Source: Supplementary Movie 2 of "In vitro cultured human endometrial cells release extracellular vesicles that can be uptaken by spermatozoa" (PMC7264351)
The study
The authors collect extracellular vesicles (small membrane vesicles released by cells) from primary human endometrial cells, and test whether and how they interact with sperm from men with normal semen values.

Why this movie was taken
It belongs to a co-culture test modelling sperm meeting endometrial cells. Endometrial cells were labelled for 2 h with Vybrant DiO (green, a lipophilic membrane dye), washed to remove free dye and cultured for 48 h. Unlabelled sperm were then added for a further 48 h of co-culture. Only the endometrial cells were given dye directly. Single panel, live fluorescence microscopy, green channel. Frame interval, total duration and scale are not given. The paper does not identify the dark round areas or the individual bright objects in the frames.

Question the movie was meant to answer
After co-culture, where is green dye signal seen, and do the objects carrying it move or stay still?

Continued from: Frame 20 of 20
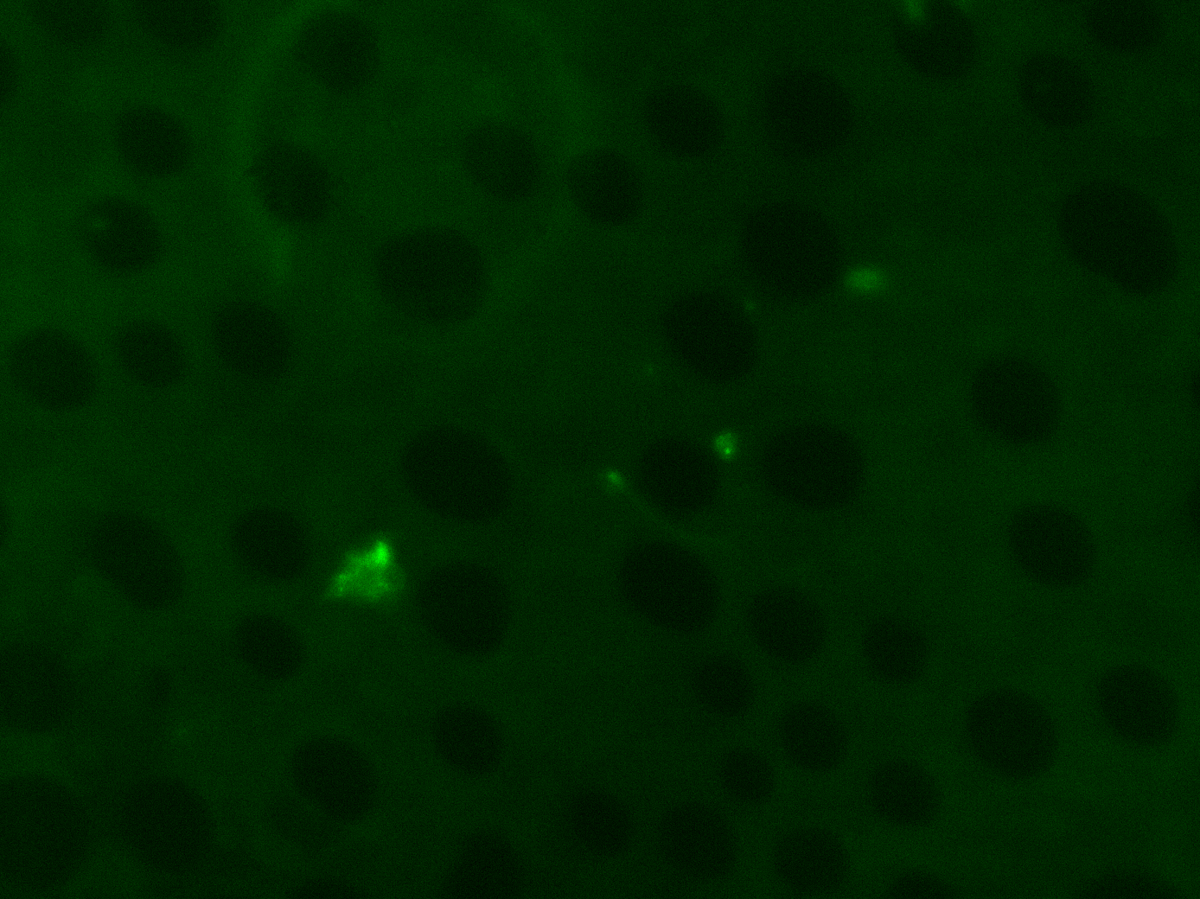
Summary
At least one sperm, never dyed directly, appears to have acquired DiO, presumably on membrane or dye released by the labelled endometrial cells; the release itself is not seen. No clock is given, so times are frame numbers. The sperm swam throughout frames 2–20. Its flagellum reversed its bow at nearly every frame to frame 7 and formed an S-shape (frames 8 and 12), and its head swung from side to side in step with the near tail, as expected from alternating dynein activity, although individual beats were unresolved. It advanced about one-fifth of the visible tail length per frame to frame 10, about one-sixth to frame 16, then made shorter steps, nearly paused at frame 19 and resumed on a turned course at frame 20. It crossed over ovals without being blocked. Signal stayed brightest at the head and fainter along the tail, but the head lost about half its brightness relative to the large mass, more likely by leaving focus than by losing dye. A granular cluster, probably loose dye-rich membrane, crept slightly through frame 8, reversed, left its oval by frame 12 and tumbled along a changing path. The dimmer spot crept slowly, mostly early. The large mass rocked and its bright flank contracted to a knob (frames 8–10), but it stayed in place, perhaps as a dying cell or aggregate. A large, faint ring of out-of-focus signal drifted into the field until frame 18.

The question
The movie answers this partly. Signal appears on one sperm's head and tail (clearest in frames 2–5), on the granular cluster, the dimmer spot, the large mass, the drifting out-of-focus ring and diffusely around the dark ovals. The sperm clearly moves under its own power: it travels in frames 2–18 and 20 while neighbouring ovals stay fixed. The cluster also moves, mainly in frames 9–18 and 20, but without a visible tail, so it was probably carried or pushed; the ring drifts too. The large mass and the dimmer spot are nearly stationary. Unlabelled sperm cannot be seen, so the labelled fraction is unknown. Vesicle delivery, direct contact, leaked dye and autofluorescence are not distinguished, and lipophilic vesicle dyes are known to spread to other membranes (PMC7768372).

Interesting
1. The glow surrounds the ovals without visible cell borders. The arcs seen from frame 2 belong to a concentric ring, more than two sperm-tail lengths across, that slides about two-thirds of a tail length over fixed ovals, brightening those it covers. It is probably a dye-bearing object floating far out of focus. In the study's other movie, similar rings appear and the likely endometrial cells are granular patches with no such ovals. This weakens the labelled-sheet reading; what the ovals are stays open. Confidence is moderate. Confocal sections, nuclear staining and a cell-free conditioned-medium control would test it.

2. The sperm's head outshines its tail, as in a sperm in the other movie. Dye-bearing membrane may bind the head or midpiece preferentially, but the head region simply may hold more membrane or autofluoresce. Seminal vesicle cargo, by contrast, went mainly to the flagellum, with head labelling in a subset of sperm (PMC11466262). The pattern is clear; its cause is uncertain. Undyed co-cultures, acrosome and mitochondrial markers, and purified labelled vesicles could separate these.

3. The cluster first drifts nearly parallel to the ring (frames 10–14), which suggests a shared current, then turns away while the ring keeps its course. Flow may differ between depths, or unseen sperm may push the cluster. Confidence in either is low. Simultaneous phase contrast, with immobilised sperm as a control, would decide.

